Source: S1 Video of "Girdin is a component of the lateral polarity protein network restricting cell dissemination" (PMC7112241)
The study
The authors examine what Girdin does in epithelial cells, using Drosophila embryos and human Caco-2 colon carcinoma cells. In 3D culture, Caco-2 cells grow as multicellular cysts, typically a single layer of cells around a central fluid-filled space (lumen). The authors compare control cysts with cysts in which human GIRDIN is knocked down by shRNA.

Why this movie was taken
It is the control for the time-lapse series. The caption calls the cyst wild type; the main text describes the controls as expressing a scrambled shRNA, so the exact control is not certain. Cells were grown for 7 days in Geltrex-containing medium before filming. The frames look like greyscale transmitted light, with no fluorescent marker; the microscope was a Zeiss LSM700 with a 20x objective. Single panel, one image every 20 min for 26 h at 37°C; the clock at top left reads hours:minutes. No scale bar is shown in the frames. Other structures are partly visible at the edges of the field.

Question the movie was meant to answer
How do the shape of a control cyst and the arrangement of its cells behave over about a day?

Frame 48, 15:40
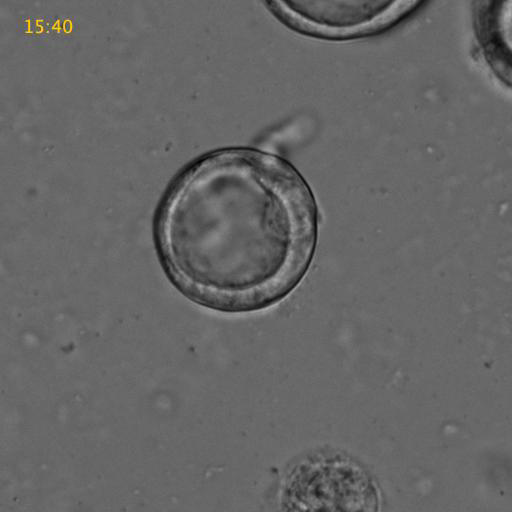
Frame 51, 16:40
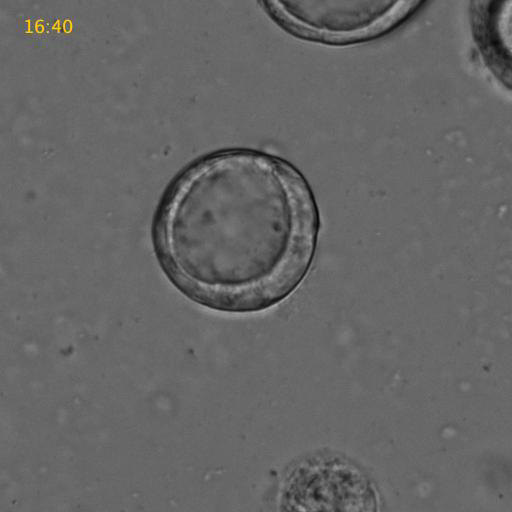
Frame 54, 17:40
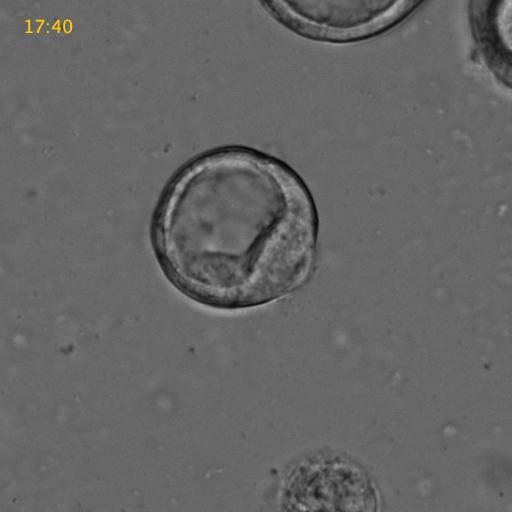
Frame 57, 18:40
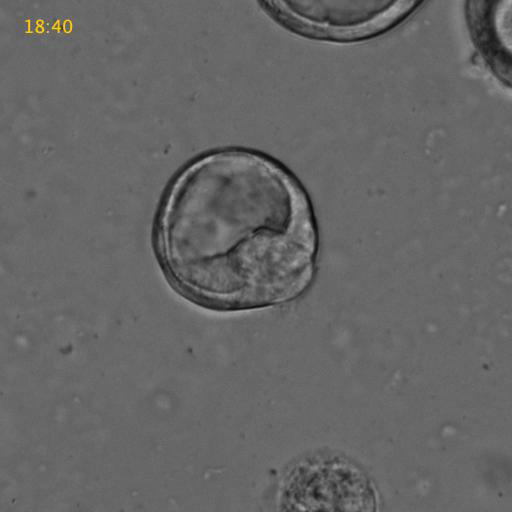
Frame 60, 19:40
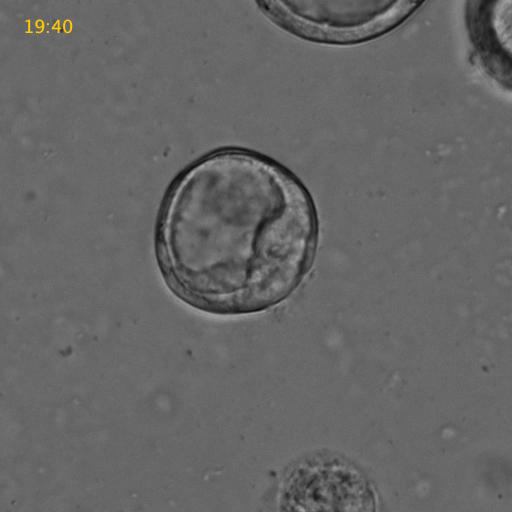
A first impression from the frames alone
One basal sector repeatedly fails: a small point, then a notch with the large fold, a scalloped edge, a corner and finally an outgrowth. Frames: a tiny basal spike appears at this edge by 15:20 and persists to 17:00. The notes place the notch that opens before the deep fold at that point (17:20). The notch is open at 18:40, a dark scalloped contour lines the sector at 20:20, a blunt corner is there at 23:40, and bright finger-like material projects from about the same height on the flank at 24:20-25:00. Inference: these may be one persistent lesion, such as a gap in basal attachment or basement membrane, or one unusual cell, rather than independent events. A small visible basal defect about two hours before the largest fold would make it a predictor of where the wall fails. The notch and fold lie somewhat below the original point, so identity of the site is not proven.

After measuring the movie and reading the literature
Basal bumps and folds share a flank
One control gut-cell cyst shows a tiny outward point, then a deep notch and fold, and hours later a retracting finger on the same side, but the notch slides away, the edge is smooth between events, and most similar points elsewhere lead to nothing, so a single lasting weak spot is not shown.

Whether the point, notch, fold and finger on this cyst's right flank are one lesion cannot be tested directly: there is one control cyst, one plane, no matrix marker, and tracking through the fold failed. The tests that could be run count mostly against it.

The individual features are real. After registration to background debris, a basal point about 1 um high stands at -6 to -10 degrees (just above 3 o'clock) in frames 47-51, peaking in frame 48. In frame 53 a sharp notch opens and the large fold begins. Dark scallops appear inside a smooth outer contour in frames 60-62. From frame 73 a bright finger projects from -4 to -11 degrees, then shrinks by frame 78.

The notch opens 8-12 degrees below the point, and its upper lip slides to about +20 degrees by frames 55-57. Wall texture stops correlating during the fold: cells or focal plane changed. The contour is smooth from frame 63 to 71, about three hours. The finger is blurred, so its root is probably out of plane.

Only the point and the finger share an angle, within about 5 degrees. The same measure finds about 15 other bumps; by hand, windows of 5 degrees around them cover about 40% of the scored contour, so such a match is often expected by chance. About 13 of the 15 lead to no deep fold, including one at -173 degrees lasting 14 frames.

Some measurements favour a local weakness. A bump stood at -10 degrees in frames 31-34, a groove near +3 degrees preceded the notch, a bulge lay at +20 to +60 degrees in frames 24-43, and the earlier 9 o'clock fold also followed a bump at +170 degrees. Two of three large wall distortions thus followed a nearby bump. Debris and contrast reversal affect the lower sector.

The simplest reading (inference) is a lively but coherent cyst. The point peaks in the same frame as the extension at 1 o'clock and may belong to that episode; the fold resolves; the finger is a second transient extension. The source paper already shows this cyst in Fig 5A, with the first extension arrowed and the fold, describes resolved rearrangements, and counts transient extensions in 41% of controls. It does not report the point, notch or site. Microspikes as protrusion precursors (PMC8394122) and use of existing membrane holes (PMC9498339) are known elsewhere. The sequence repeats clearly in 0 of 3 knockdown movies, an unfair test. I put a shared weak spot near 8%.

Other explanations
R1, one persistent lesion (basement-membrane gap or one unusual cell): about 8-10%. For: point and outgrowth share an angle, which also had a bump in frames 31-34. Against: moving notch, smooth interval, out-of-plane outgrowth, lost tracking. No matrix marker.
R2, a weak place lower on the flank rather than at the point: about 12%. For: a lens-like bulge at +20 to +60 deg in frames 24-43 and a shallow groove near +3 deg in frames 41-51 precede the notch there. Against: the bulge vanished in frames 44-46, and fixed debris at +25 to +65 deg plus a contrast reversal could move the measured edge.
R3, focus or debris artefact for the linking features: about 5-10%. The debris is static and below the point; point, notch and fold are sharp over several frames. Scallops could be cells overlapping at different heights.
R4, basal points predict where the wall fails (overlaps R1 and R2): about 7%. For: 2 of 3 large distortions followed a nearby bump. Against: about 13 of 15 other bumps were followed by no deep fold, including one at -173 deg lasting frames 37-50 (a small inward lobe sits on that side in frames 43-46, a check, but no deep fold followed); and the 12-1 o'clock distortion (frames 45-47) had no bump there in the preceding 3 h.

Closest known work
Nearest: PMC7112241 (opened), the source: same cyst; fold read as a resolved rearrangement; extensions counted per cyst. What is left as new is only the position information (one flank, one cyst), with no proven link.
PMC8394122 (opened): MCF10A acini pierce the basement membrane with short actin microspikes (mostly <2 um, life cycle minutes), described as precursors of longer protrusions, with local hot spots. Differs: shorter lifetimes, actin imaged, no lumen fold.
PMC9498339 (opened): basement-membrane perforations in cancer spheroids enlarge without rising in number, and later cells follow existing holes; it also notes small perforations in embryonic epithelia holding only cytoplasmic extensions. Nearest idea to a reused gap. Differs: cancer cells in collagen, matrix imaged.
PMC10605924 (opened): long protrusions extend and retract through basement-membrane holes. Differs: cancer cells, no fold.
PMC7903752 (opened): epithelial organoids inflate and suddenly collapse, modelled as rupture. Differs: whole-lumen size oscillation, not a sector fold.
PMC3527519 (not opened, abstract only): extension formation in epithelial cysts with HGF.

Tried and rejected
Automatic contour tracing failed where edge contrast reverses and where debris or extensions touch the contour, so single-sector measurements and eye readings were used there. The strict all-round bump detector missed the small point and was replaced by one that finds it. Tracking wall cells by texture across the fold failed. Whole-cyst drift was ruled out by debris registration. An earlier statement of mine that the 9 o'clock fold had no prior bump was withdrawn: +170 deg, frames 21-23. Searches for a paper linking a basal point, fold and later outgrowth at one site found none, but these cover titles and abstracts only. Could not be run: matrix or cell markers, 3D views, a second control movie.

